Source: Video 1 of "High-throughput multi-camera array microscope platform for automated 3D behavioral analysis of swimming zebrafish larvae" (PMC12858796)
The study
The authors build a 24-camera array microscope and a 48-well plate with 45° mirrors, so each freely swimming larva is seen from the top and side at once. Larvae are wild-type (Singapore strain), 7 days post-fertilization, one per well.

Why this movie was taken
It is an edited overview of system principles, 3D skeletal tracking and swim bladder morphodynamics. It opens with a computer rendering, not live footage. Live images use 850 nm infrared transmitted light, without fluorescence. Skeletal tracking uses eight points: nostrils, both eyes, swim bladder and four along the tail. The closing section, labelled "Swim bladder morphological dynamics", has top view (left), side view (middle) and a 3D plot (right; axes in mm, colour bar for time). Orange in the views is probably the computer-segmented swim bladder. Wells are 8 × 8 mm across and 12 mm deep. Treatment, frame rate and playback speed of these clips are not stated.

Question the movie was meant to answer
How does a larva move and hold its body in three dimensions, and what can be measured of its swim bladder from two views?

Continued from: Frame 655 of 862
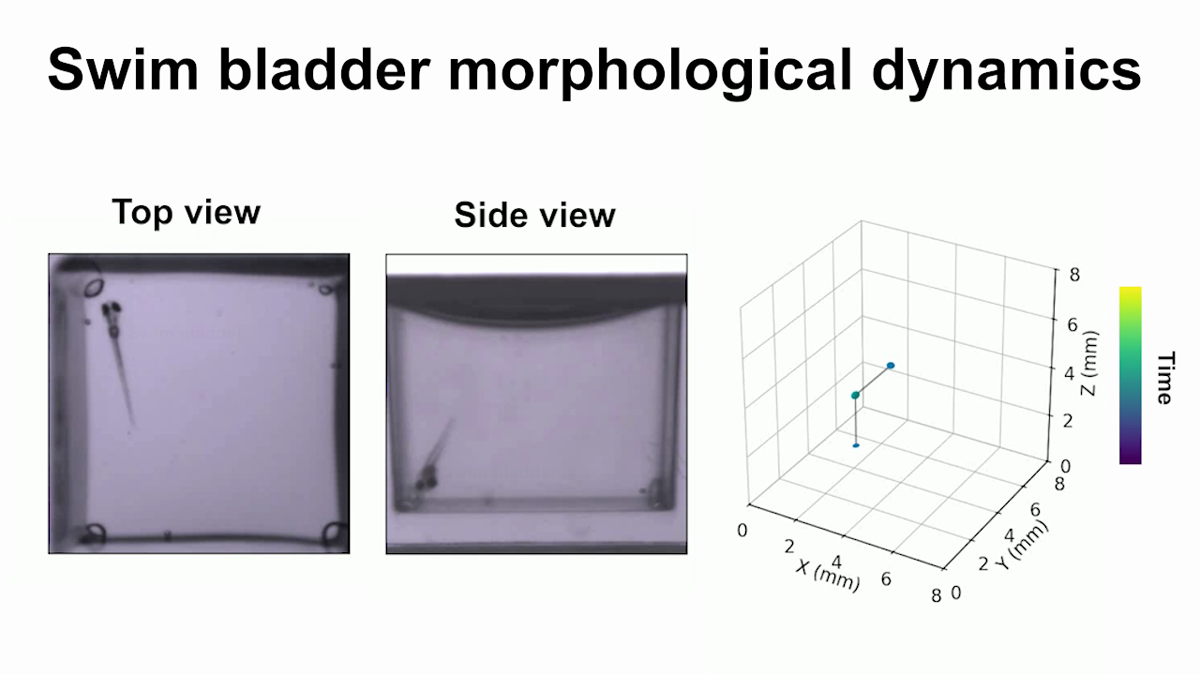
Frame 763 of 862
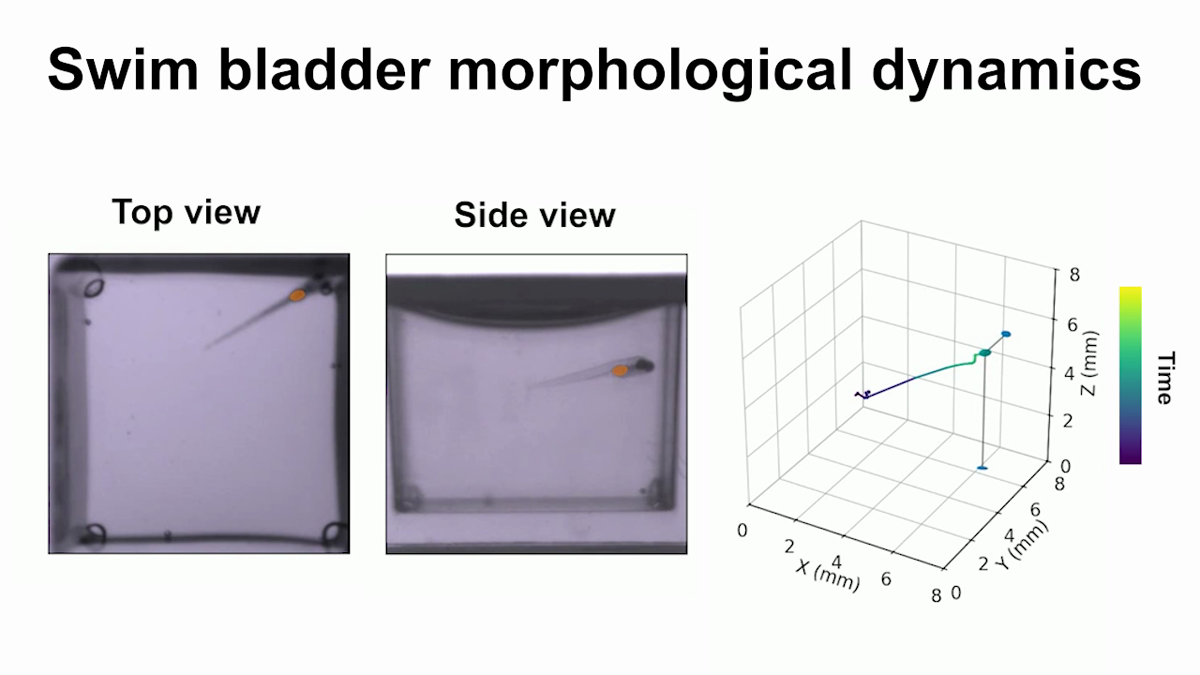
The larva makes a bout into the floor corner, drifts steeper, then turns and swims up and across the well to the opposite corner. Its initial stillness is a held image. In the first bout its tail is bent in both views and its pitch steepens from about 30° to 40°. It then keeps a straight body with its head at the floor while its tail lifts, taking it gradually past 50° nose-down. This slow pivot fits a front-heavy fish rotating between bouts, although the bladder rises slightly as it tips, so the body is not sinking. A second bent-tail bout turns it away from the corner.

The climb gains about 3 mm over some 5 mm of travel, most of it between two successive images, and passes from roughly 20° to about 10° nose-up with the head in the corner. Trunk muscles probably drove this, since gas cannot change so fast. At the corner the larva keeps rising slowly with a straight tail before it advances again, hinting at slight buoyancy or unresolved fin lift.

The segmented bladder, just behind the head, looks rounder from above when the fish is steep and longer once it is nearly level. Tilt alone predicts this, so no gas change or squeezing is needed.

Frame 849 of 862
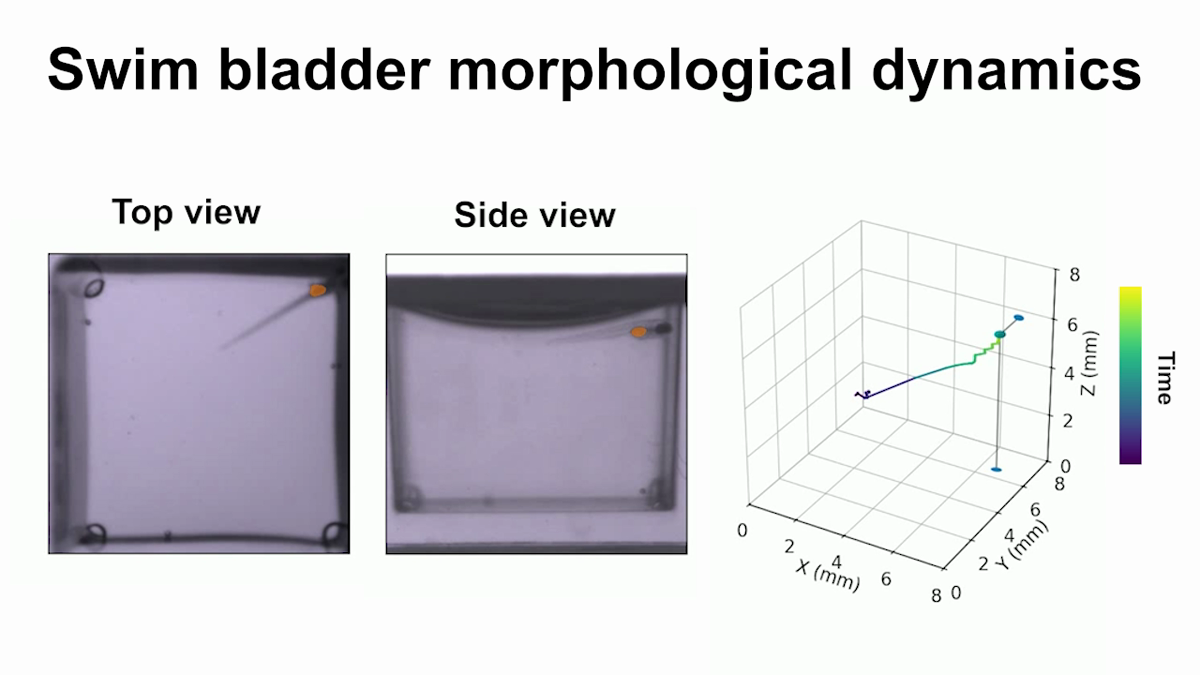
The larva rises about 1 mm more up its corner, steadily at first and then slowing to a near stop just below the curved water surface. Its bladder rises nearly twice as far as it moves forward, while its body stays only slightly nose-up, flattening by a few degrees. So it is not simply swimming along its tilted axis.

Its forward moves come in short steps, and its tail is caught curved twice, so small bouts push it into the corner. The upward motion, however, continues smoothly between those steps while the tail is straight. This fits slight positive buoyancy or continuous lift better than a climb made only of bouts, with the nearby surface probably slowing it. Pectoral fin sculling, which is not resolved, or upward flow along the wall could also explain it; in other work, larvae do climb more steeply than their posture by using their fins (PMC6783269).

The bladder keeps a similar oval from the side. From above its outline grows by roughly a third and becomes less regular as it enters the dark, refracting corner. Because the side outline does not grow, segmentation is a likelier cause than gas gain. No gulp is visible. This clip therefore shows bladder position and apparent outline well, but not a clear change in volume.

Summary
A 7-day larva swims in bouts of trunk and tail bending, with its gas-filled bladder offsetting part of its weight. In other work, otolith signals guide its tilt through trunk and fins. Frames 1–287 are rendering or explanation; playback speed is unstated, so only frame numbers give time.

Across the plate (327–333), a minority of larvae turned or advanced while most neighbours held still, fitting independent bouts rather than a shared startle. In two enlarged wells (439–473), one larva became almost vertical nose-down with a tail wave. The other sank steadily and flattened during pauses, then regained height and a nose-up tilt during bouts.

A tracked larva (481–629) dived nose-down and climbed nose-up through two depth cycles, with its tail often caught bent. In the bladder clip (655–849), after a held image, a larva swam into a floor corner, pivoted past 50° nose-down, turned, and climbed to the opposite corner. It then rose about 1 mm more while nearly level.

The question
The movie partly answers it. It shows clearly that the larva's pitch often matches its vertical travel (481–629), and that the side view reveals tilt that looks like shortening from above (439–465). It catches single bent-tail postures but does not resolve tail-beat cycles or fin movements, and rates cannot be given without timing.

Two views give the bladder's position and apparent outline (699–849). Its top outline was rounder when the fish was steep and longer near level, as tilt alone predicts. The enlarged, irregular late outline, in a dark corner, is probably a segmentation effect, since the side outline did not grow. No gulp was visible, and no change in volume was shown.

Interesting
1. The larva beside the wall rose smoothly between its small forward steps, with its tail straight (745–849). Slight positive buoyancy, continuous fin lift or flow along the wall could explain this. Confidence is high for the motion and low for the cause. High-speed fin imaging, fin removal and tracking of anaesthetized larvae would test it.

2. Larvae may differ in net buoyancy: one sank steadily in each pause (439–461), while another rose in its pauses, even as it tipped nose-down with its head at the floor (709–731). Both tipped nose-down, fitting front-heavy bodies, but unseen fin movements could contribute. Confidence is moderate for the difference and low for its cause. Relating drift under anaesthesia to bladder volume measured from both views would test it.

3. The tracked larva's head was within about 1 mm of a wall in nearly all images and near a corner in over half (481–629). It may prefer walls, or walls may simply stop it; this is one fish, and successive images are not independent. Confidence in preference is low. Comparing occupancy across all wells with simulated swimmers, in round and square wells, would separate these.

